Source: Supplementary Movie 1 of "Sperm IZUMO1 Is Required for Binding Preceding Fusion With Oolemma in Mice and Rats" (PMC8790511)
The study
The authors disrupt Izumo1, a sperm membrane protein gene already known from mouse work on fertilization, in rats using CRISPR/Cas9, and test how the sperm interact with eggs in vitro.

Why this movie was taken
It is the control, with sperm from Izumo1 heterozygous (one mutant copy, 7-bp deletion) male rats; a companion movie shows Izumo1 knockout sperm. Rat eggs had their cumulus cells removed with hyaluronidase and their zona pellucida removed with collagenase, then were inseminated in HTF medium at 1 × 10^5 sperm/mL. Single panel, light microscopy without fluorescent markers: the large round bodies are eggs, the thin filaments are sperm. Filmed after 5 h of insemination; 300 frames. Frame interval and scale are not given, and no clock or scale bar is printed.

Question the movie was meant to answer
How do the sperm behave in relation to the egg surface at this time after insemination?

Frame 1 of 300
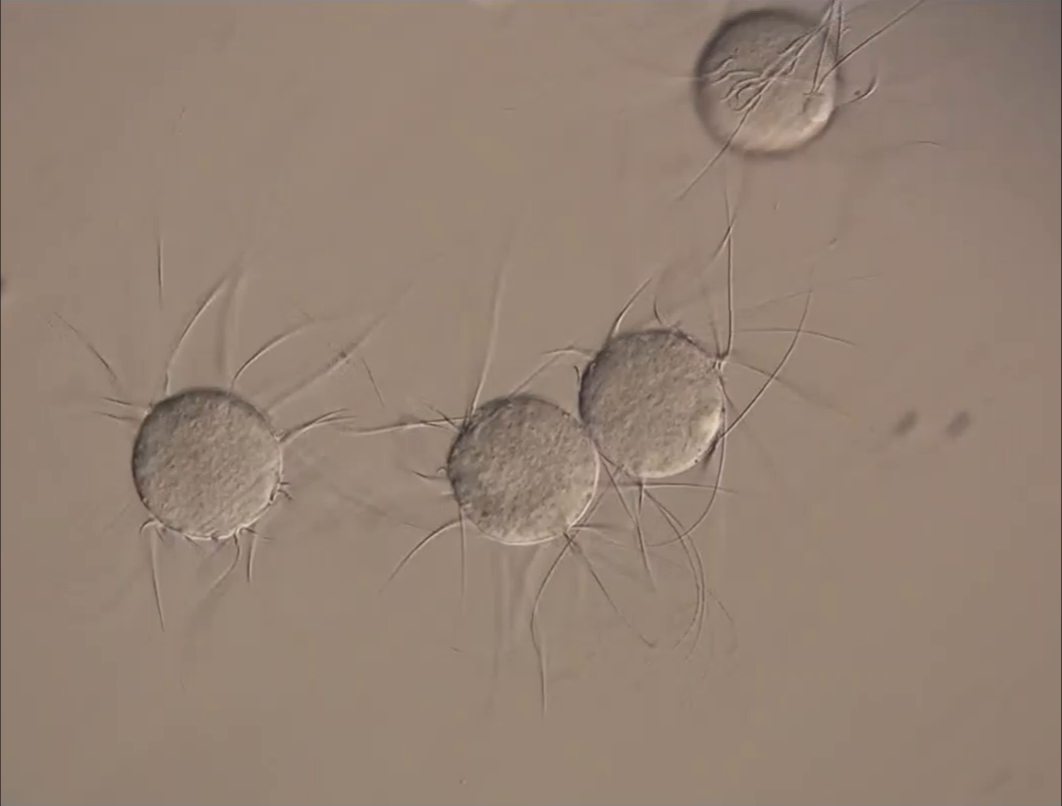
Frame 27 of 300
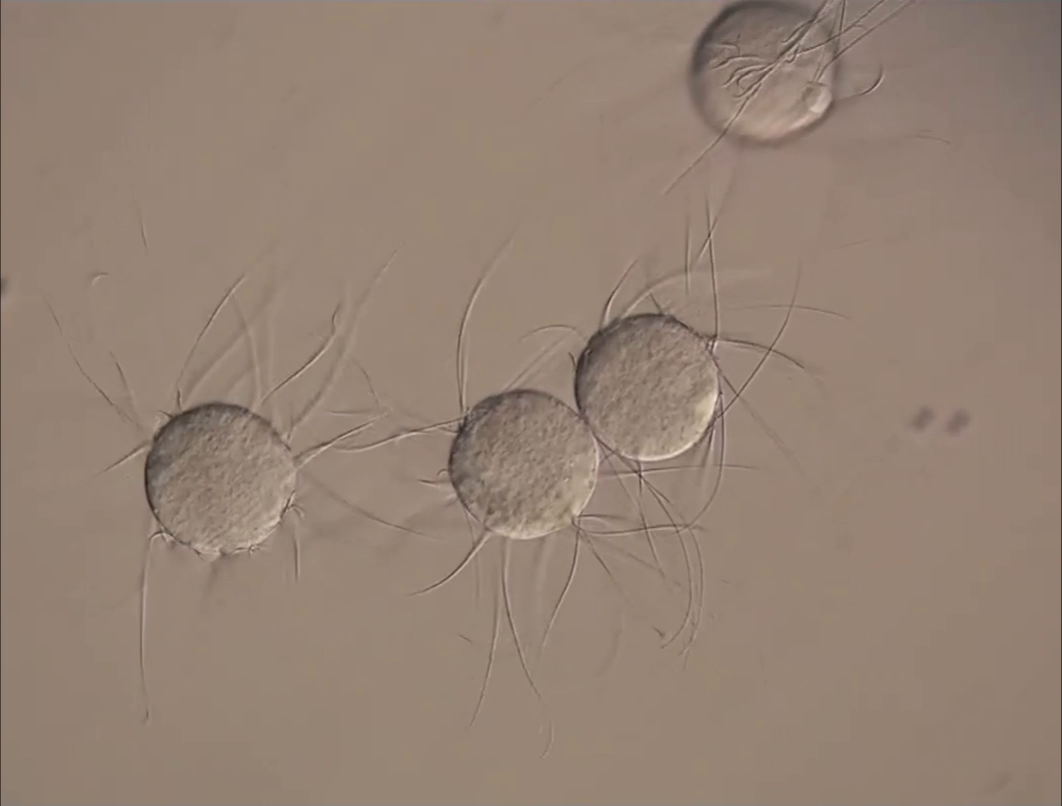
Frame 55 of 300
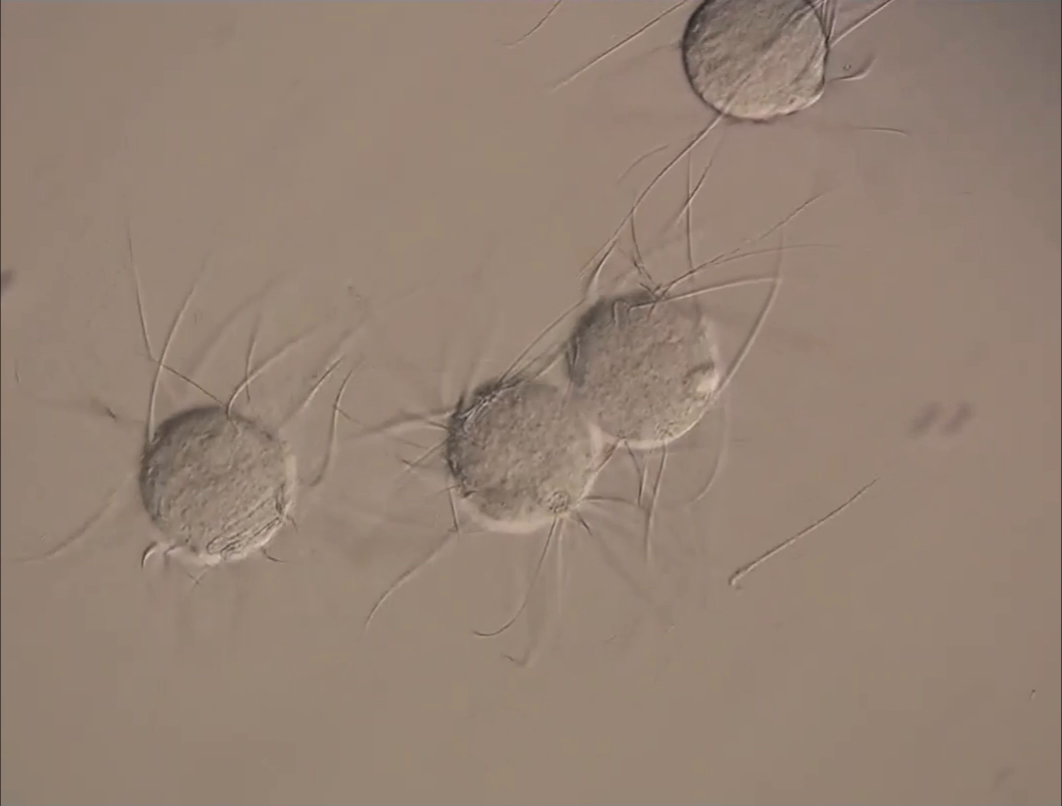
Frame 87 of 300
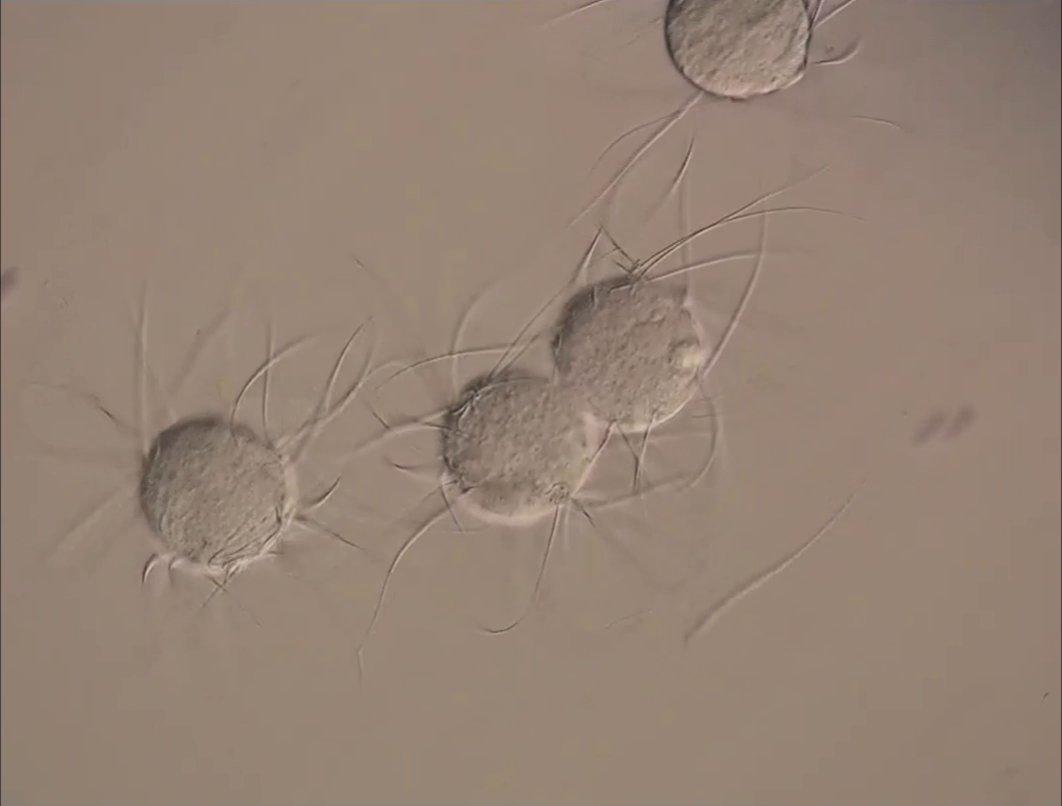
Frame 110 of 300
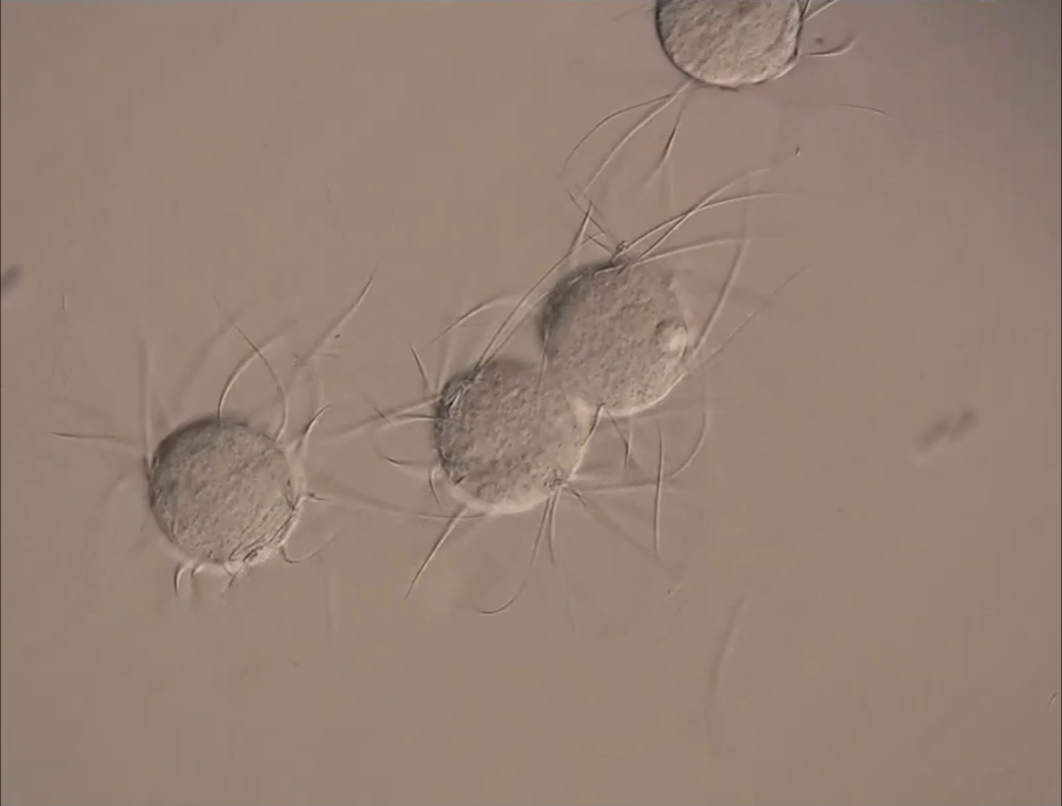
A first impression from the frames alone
The pair's long axis swings into line with the uppermost egg while the gap to that egg narrows. Seen: the angle between the pair's axis and the line from its upper egg to the uppermost egg falls steadily. My rough contact-sheet estimates are 42° at frame 1, 32° at 87, 18° at 154, 10° at 231 and 5° at 300. The centre distance to the uppermost egg shrinks by roughly a tenth. Long tails span this gap throughout. The notes treat the turn as unbalanced thrust or flow. Inference: a turn that runs toward alignment with a neighbour, with the gap closing, is also what a weak tether would give, with tails bound to one egg tangled among those of the next and pulling the eggs into a straighter chain. Sperm could then link eggs mechanically as well as push them. The uppermost egg is increasingly cropped, so its centre is estimated from its lower rim.

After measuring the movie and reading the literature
Sperm-covered eggs swing into a straighter chain
In one movie, three rat eggs carrying beating sperm turn together by about 40° until they nearly line up with a fourth egg, but the movie cannot show whether tangled tails pull the eggs or the bound sperm simply push them round.

The deciding tests cannot be run here: the movie stops 6° before alignment, no tail was cut, and the companion movie has no tail fringe. What follows is one event in one movie.

Zona-free rat eggs carry a fringe of beating sperm. Four matter: A at left, the touching pair B and C, and D at the top. The first reader saw the pair swing into line with D while the gap to D closed, and suggested a tether of tangled tails.

The swing is real. Tracked centres give 40.9° falling to 6.0°, close to the reader's estimates. It is the pair's own turn, 29 to 66°, while the C-D line stays near 70°. The gap to D shrinks 9%, but only after about frame 155, and cropping of D is unlikely to explain it. Alignment and approach are thus largely separate in time.

Egg A, touching nothing, goes round with the pair: the A-B line turns 41°. B and C spin about as much as their axis turns; A's spin is less certain and D's is not different from zero. D lies 209 px from where a rigid turn of the other three would put it, so a single flow turning all four is excluded, though a local vortex is not.

Is D tethered? Tails cross the gap, but no fixed attachment was identified. The touching pair moves together in all five time bands tested. C and D show a correlation only in the slowest band (r -0.41, p 0.036, uncorrected), and so do A and B (r -0.57). These hints neither show nor exclude a link. The joint angle also closes more slowly late, which a tether would allow. At the A-B gap a strand from B is visible in 16 of 16 sampled frames but clearly meets A in only about six.

Could pushing suffice? In the knockout movie one egg of ten turns 36° with a sperm against it and moves away from its neighbour. But at least four others touched by sperm turn 10° or less, so contact alone is not enough. Two eggs there approach by 6.6% with no tails seen between them, so a small approach needs no tether.

The source paper uses the movies only for adhesion. Counterclockwise turning and sliding of single eggs by bound sperm is published. I read this as that dance on a small cluster. What is left as new is three eggs, one of them detached, turning together; the cause is untested.

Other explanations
1. Tail link between A and B (about 18%). Seen for it: a strand from B points into the A-B gap in 16 of 16 sampled frames, but by eye clearly meets A or A's tails in only about six. A orbits in step; the gap narrows 17%. Coupling is mixed: axial r 0.06, -0.16, -0.42, -0.49, -0.57 from fastest to slowest band; only the slowest is below p 0.05. Negative means moving together and apart, which an active link or shared flow could give.
2. Tail tether C-D, as proposed (about 8%). For: tails cross the gap throughout; late narrowing; late slowing of the joint angle; slowest-band axial r -0.41, p 0.036. Against: 4 of 5 bands show nothing (p 0.12-0.45), five bands were tried without correction, and that band holds few independent swings; no narrowing in the first half; crossing tails lie partly in different focal planes and no fixed attachment was identified. A slack link could escape the test.
3. Externally imposed bulk flow (about 12%). Against: D is 209 px off the A-B-C turn. Not excluded: a local vortex; only ten short speck tracks were found.
4. Drift, focus or cropping (about 4%). Drift cannot change relative angles; no angle step at the focus shift near frames 30-45; crop bias about 2 px.

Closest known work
Nearest: PMC5335560 (passages read). Same: sperm bound to mouse eggs turn them, mostly counterclockwise (32 of 38), and can lift and slide them; it cites zona-free hamster eggs rotating counterclockwise. Differs: the passages read treat eggs singly. Left as new: a touching pair plus a detached neighbour turning together in zona-free rat eggs, with cause untested.
PMC12894720 (passages read): flagellar beating and sperm head motion on the oolemma; no egg-egg link in those passages.
PMC13482280 (rat DCST1/2; queried, no matching passage).
PMC10004597 (not opened; abstract opening only): one bead driven by an attached flagellum.

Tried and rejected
Coupling tests in five time bands: touching pair positive in 5 of 5; A-B and C-D each below p 0.05 only in the slowest band, uncorrected, so neither link is shown or excluded. An opposite spin of D, from a check, was dropped: not different from zero on recheck. One solid-body flow for all four eggs: rejected, D off by 209 px. Speck tracking: ten short tracks, inconclusive. Linear versus curved angle course: residual 2.04° against 1.76°, not decisive. Crop bias as cause of narrowing: unlikely. Video2 as a clean push control: weakened, since other touched eggs barely turn. Searches for eggs linked by sperm tails found none, covering open titles and abstracts only.

